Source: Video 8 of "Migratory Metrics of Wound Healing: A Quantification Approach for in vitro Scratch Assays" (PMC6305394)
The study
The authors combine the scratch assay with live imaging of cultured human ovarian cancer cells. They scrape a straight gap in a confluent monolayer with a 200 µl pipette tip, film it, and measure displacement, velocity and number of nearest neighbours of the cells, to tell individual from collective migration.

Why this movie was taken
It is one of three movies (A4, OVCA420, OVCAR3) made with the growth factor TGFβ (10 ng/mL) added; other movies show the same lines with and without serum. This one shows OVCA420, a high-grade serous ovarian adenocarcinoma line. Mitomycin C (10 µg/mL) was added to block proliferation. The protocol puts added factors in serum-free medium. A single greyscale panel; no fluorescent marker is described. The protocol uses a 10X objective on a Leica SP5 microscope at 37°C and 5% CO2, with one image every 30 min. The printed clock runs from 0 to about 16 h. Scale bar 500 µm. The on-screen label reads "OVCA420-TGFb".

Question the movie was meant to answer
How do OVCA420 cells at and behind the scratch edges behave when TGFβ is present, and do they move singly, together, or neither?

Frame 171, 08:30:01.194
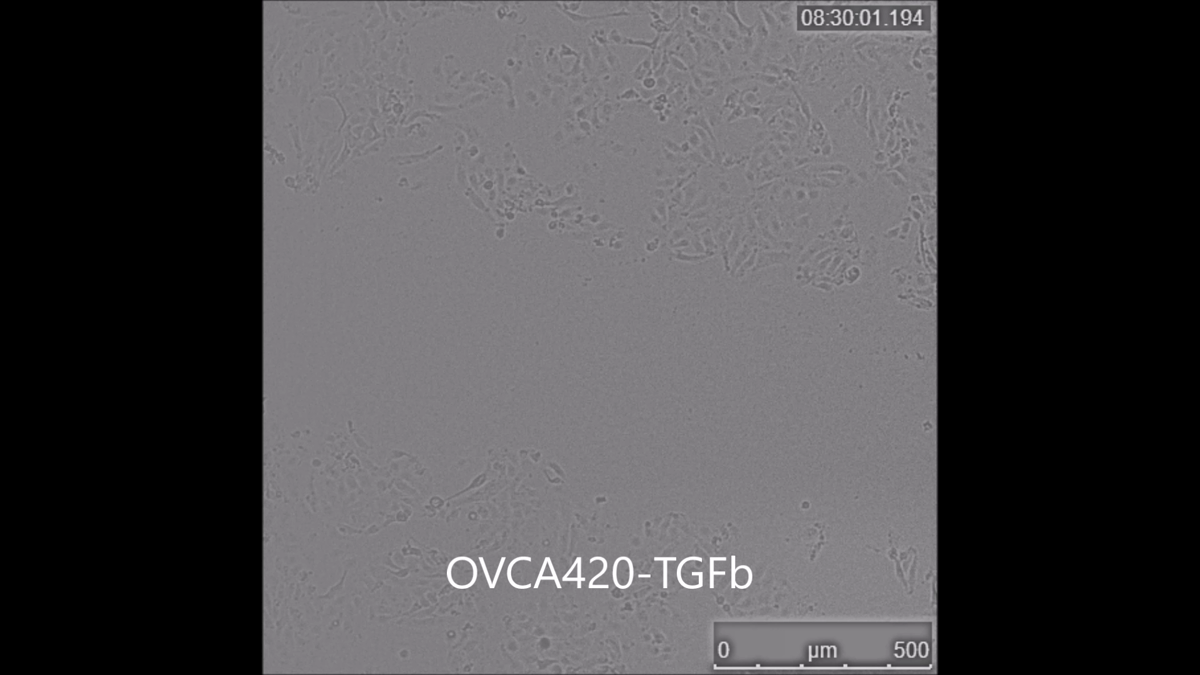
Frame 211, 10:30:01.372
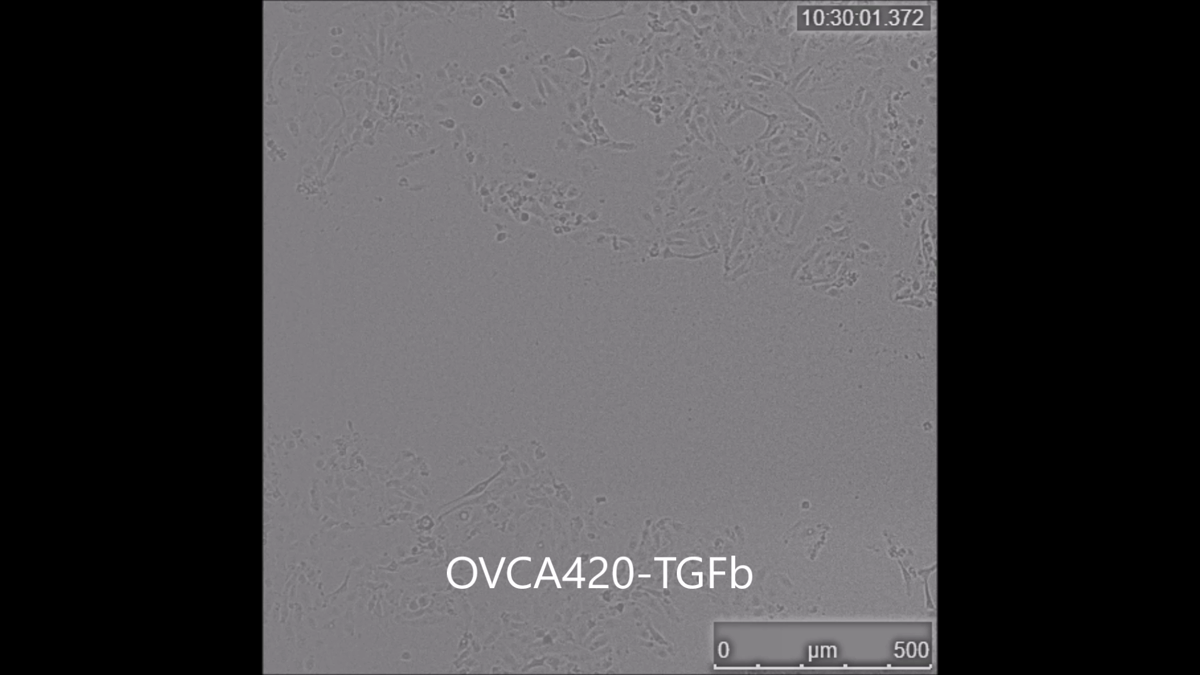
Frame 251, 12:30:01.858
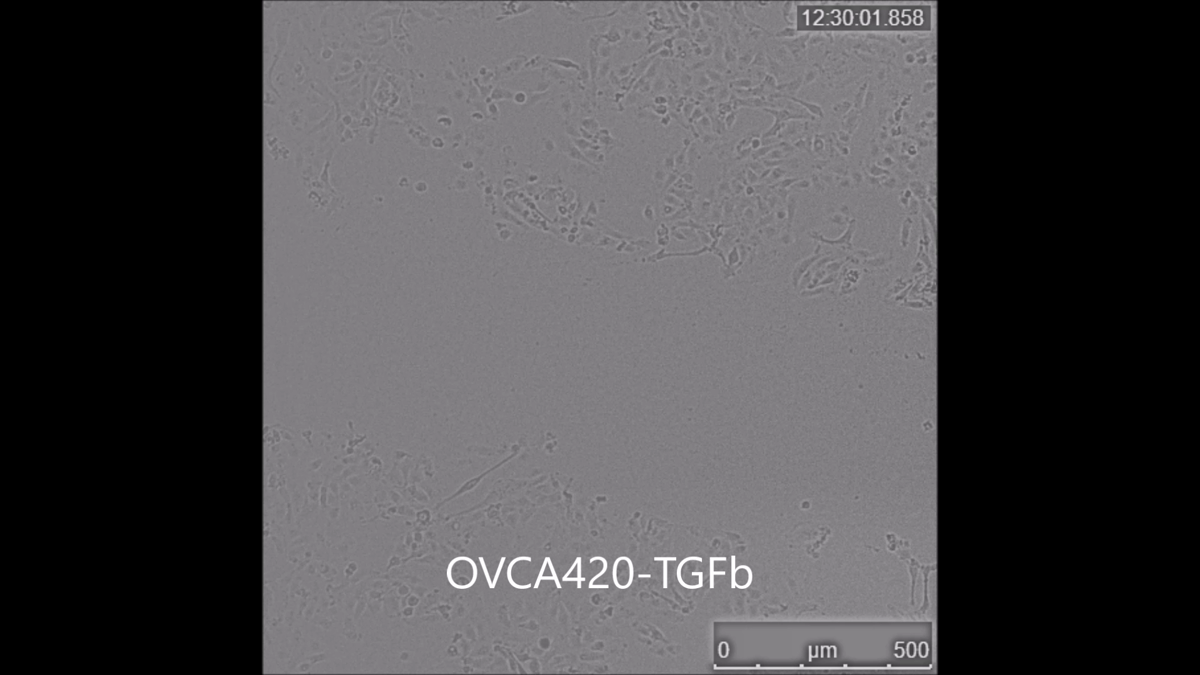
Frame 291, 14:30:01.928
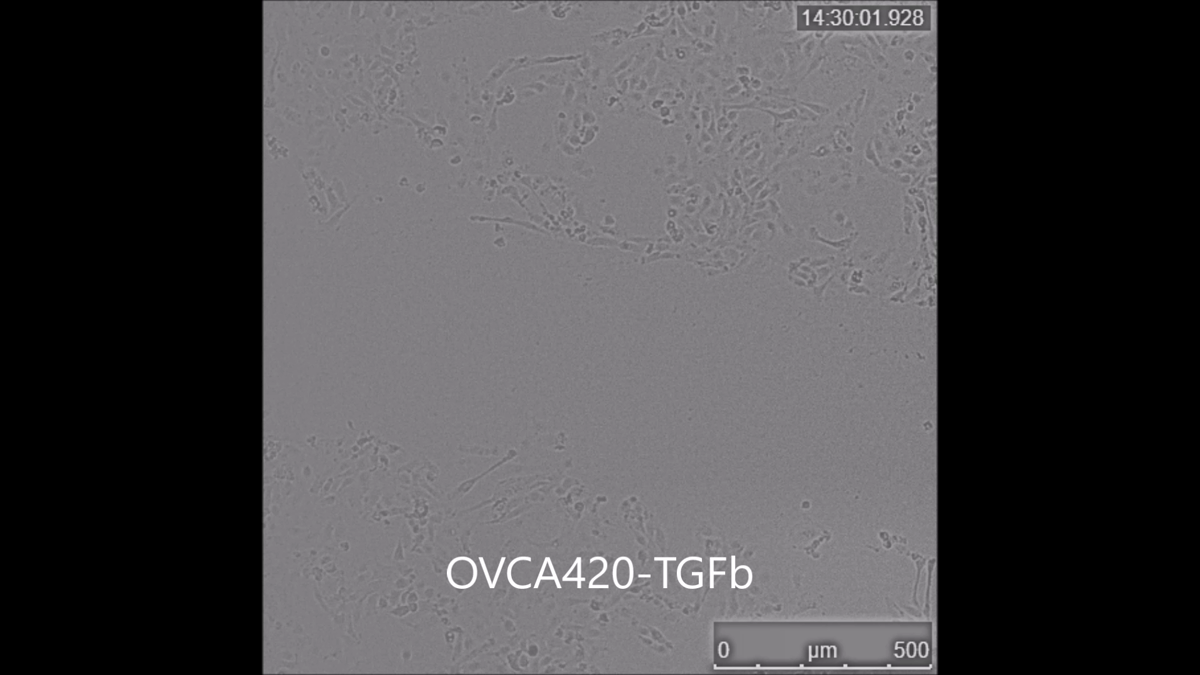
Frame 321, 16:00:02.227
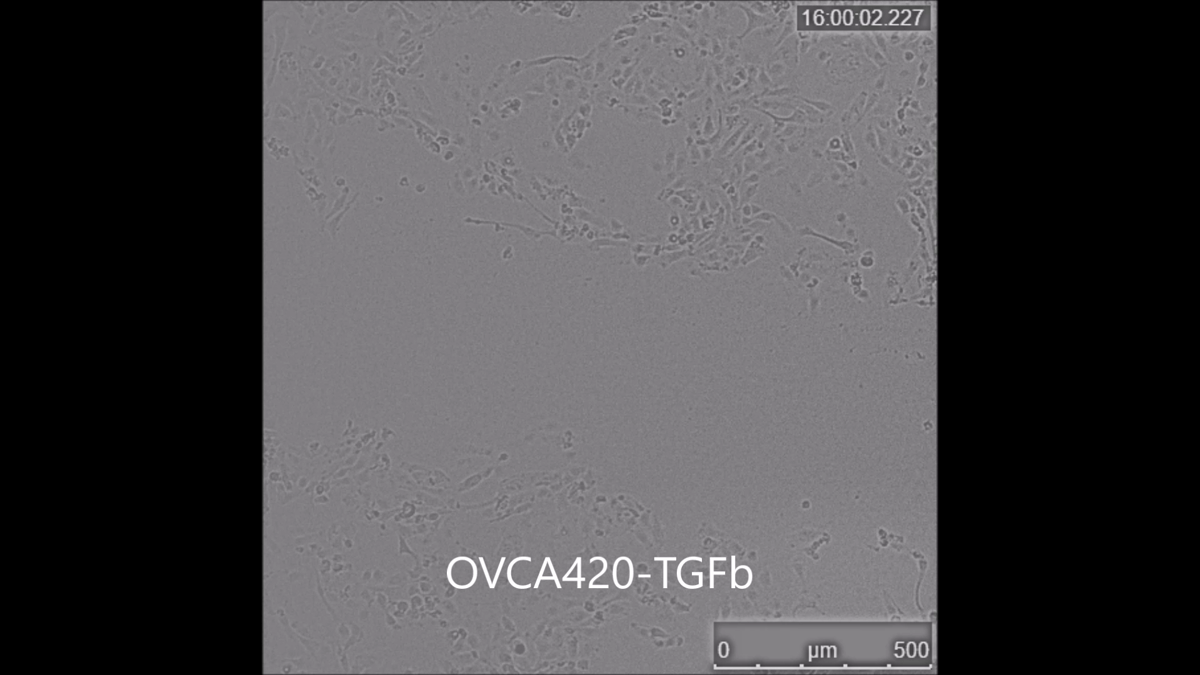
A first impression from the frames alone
The upper monolayer breaks into islands, strands and widening holes instead of closing the wound, resembling active dewetting. Frames: the upper sheet is flattest and most continuous at about 5-7 h. From about 8 h, holes and bays widen, the border recedes locally by about 100 µm (notes), and cells gather into compact groups joined by thin strings. By 16 h a broad cell-poor bay lies between the central sheet and the far-end island, where cells lay at the start. Known: contractile epithelial monolayers can retract from their substrate when cell-cell tension exceeds traction (active dewetting), and TGFβ can raise actomyosin contractility. Inference: TGFβ here may act mainly by raising tension relative to adhesion, not by scattering cells. That would be a fourth outcome beyond single, collective or no migration, and a gap-width measure would miss it. Serum-free medium, mitomycin toxicity and the initial holes are alternatives.

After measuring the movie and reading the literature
Patchy cancer cell sheet opens instead of closing
In one 16-hour movie with TGFβ added, an already patchy sheet of ovarian cancer cells did not fill its gaps: bare patches roughly doubled and one of nine measurable stretches of its edge pulled back, but tracking found no general inward pull, and no matched movie without TGFβ exists to show what caused it.

The dewetting reading fails its main available test, and its cause cannot be tested. If the upper sheet were shrinking under its own tension, features along its borders should move inward. They do not in general: of 262 border tracks pooled over six two-hour windows, 66 moved into the cells and 73 into the voids; only 7-9 h leaned inward, 21 against 10 of 54. Eight of nine usable border bins advanced over 16 h; one receded. The tracker passed a synthetic check but cannot see cells that die. No density-matched serum-free OVCA420 movie exists, so TGFβ cannot be tested as the cause.

What is seen is more modest but real. The layer began sparse, with holes beside the scratch. Persistent bare area in the upper sheet rose from about 50,000 to 103,000 µm2, and those voids look as empty as the scratch. It had already reached 94,000 µm2 at 4.5-6 h, when the sheet was said to be most continuous; contrast was merely low. One border stretch withdrew about 70-110 µm, mostly after 7-8 h. Tracks there moved away from the wound more often than toward it, 25 against 13 of 62, but unsteadily. One clump and one long thread formed. The far-end bay opened from 2-4 h, and its island later broke into blebby remnants, so some of that emptiness is probably cell loss.

Among four other movies opened, none shows lasting break-up. Serum-free OVCA420 is confluent and intact, so its density differs. OVCA420 with serum starts patchy, forms bays at about 10 h, then refills: 30,000, 41,000, 40,000 and 28,000 µm2. Its border tracks lean into voids, 81 against 47 of 175, unlike the even split here. Its caption mentions no mitomycin. Failure to refill could thus come from absent serum, mitomycin or TGFβ. OVCAR3 and A4 with TGFβ stay whole, but are other, denser lines.

I conclude that a sparse, starved layer failed to refill and its voids coarsened, with local retraction, clumping and loss in unknown proportion. The paper reports only a shift toward EMT, shown as one PCA point, and discards tracks that end early. Hole-forming dewetting of cell sheets is known, and TGFβ helped OVCAR3 close scratches elsewhere. What remains is a caution: the supplied TGFβ and serum-free movies differ in starting density, so a shift between them is hard to assign to TGFβ if such fields were compared.

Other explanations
1) Sheet-wide active dewetting raised by TGFβ. For: void growth, one concave receding arc, one clump, one thread. Against: tests it needs came out against or cannot be run: no net inward border motion (66 against 73 of 262); no net convergence in flow (weak, since the flow check over-read contraction); 8 of 9 bins advance; much opening before 5 h. OVCAR3 and A4 with TGFβ stay whole, though other lines and denser. Traction, myosin or ROCK inhibition and a TGFβ-receptor inhibitor cannot be tested here. About 0.07.
2) Mainly death or detachment. For: blebby remnants, lost island; Methods warn of viability loss after starvation and mitomycin. Against: cover is nearly stable after 1 h; no death marker; automatic count failed. About 0.13.
3) EMT-like loosening (authors' reading; Figure S3). For: spindle cells and threads. Against: clumping and little single-cell entry into the wound. Can coexist with the best explanation; not a separate share.
4) Imaging artefact as the main cause. Drift is small, late voids match the gap and the receding border is visible. About 0.05; however the 'most continuous at 5-7 h' impression does coincide with low contrast (strong-contrast pixels 4.1% at 0 h, 0.7% at 6-7 h, 3.0% at 16 h).

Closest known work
Nearest opened: PMC11378474, a review describing Perez-Gonzalez et al. (not opened): MDA-MB-231 monolayers with induced E-cadherin wet for 24 h, then actively dewet into a 3D rim; and Douezan and Brochard-Wyart 2012 (not opened): hole formation in S-180 monolayers on non-adhesive substrate. Same: sheets that retract and open holes. Differs: sparse ovarian cells, scratch, TGFβ, no stress measured, no rim, no general inward motion. Left as new: only an unmeasured void growth in one OVCA420+TGFβ movie.
PMC4180856 (opened): TGFβ isoforms at 10 ng/mL promoted scratch closure in OVCAR3 over 72 h in 1% serum with epithelial shape kept; opposite outcome, different line.
PMC3419689 (abstract only): TGFβ triggers apoptosis in low-grade serous ovarian cells. PMC13469578 (abstract only): model of spontaneous hole formation in monolayers. PMC1318462 (abstract only): TGFβ1 increases gel contraction and apoptosis of fibroblasts.

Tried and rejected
Coverage fraction: nearly flat, too blunt for hole coarsening. TV-L1 flow returned no output. ILK flow read synthetic contractions of -0.040 and -0.100 as -0.120 and -0.167, so sizes are not used; its -4.2 µm/h at the left arc (10-12 h) is not matched by tracks (median -2.3 µm over 9-11 h, 0 over 11-13 h) and is withdrawn as evidence of steady retraction. Patch tracking: recovered a synthetic shift in 5 of 5 seeds; empty-gap seeds survived in 3 of 200 at 7-9 h and 0 of 200 at 9-11 h. It follows bright features, not verified cells, and loses those that die or reshape, so it is blind to loss. Round-cell count returned zeros from bad thresholds, discarded. Two rightmost edge bins dropped for debris; a serum bin at -128 µm at 13 h treated as likely segmentation failure. Void measure not run on confluent movies. Lower sheet judged by eye only because of the label: some clumping and gaps.

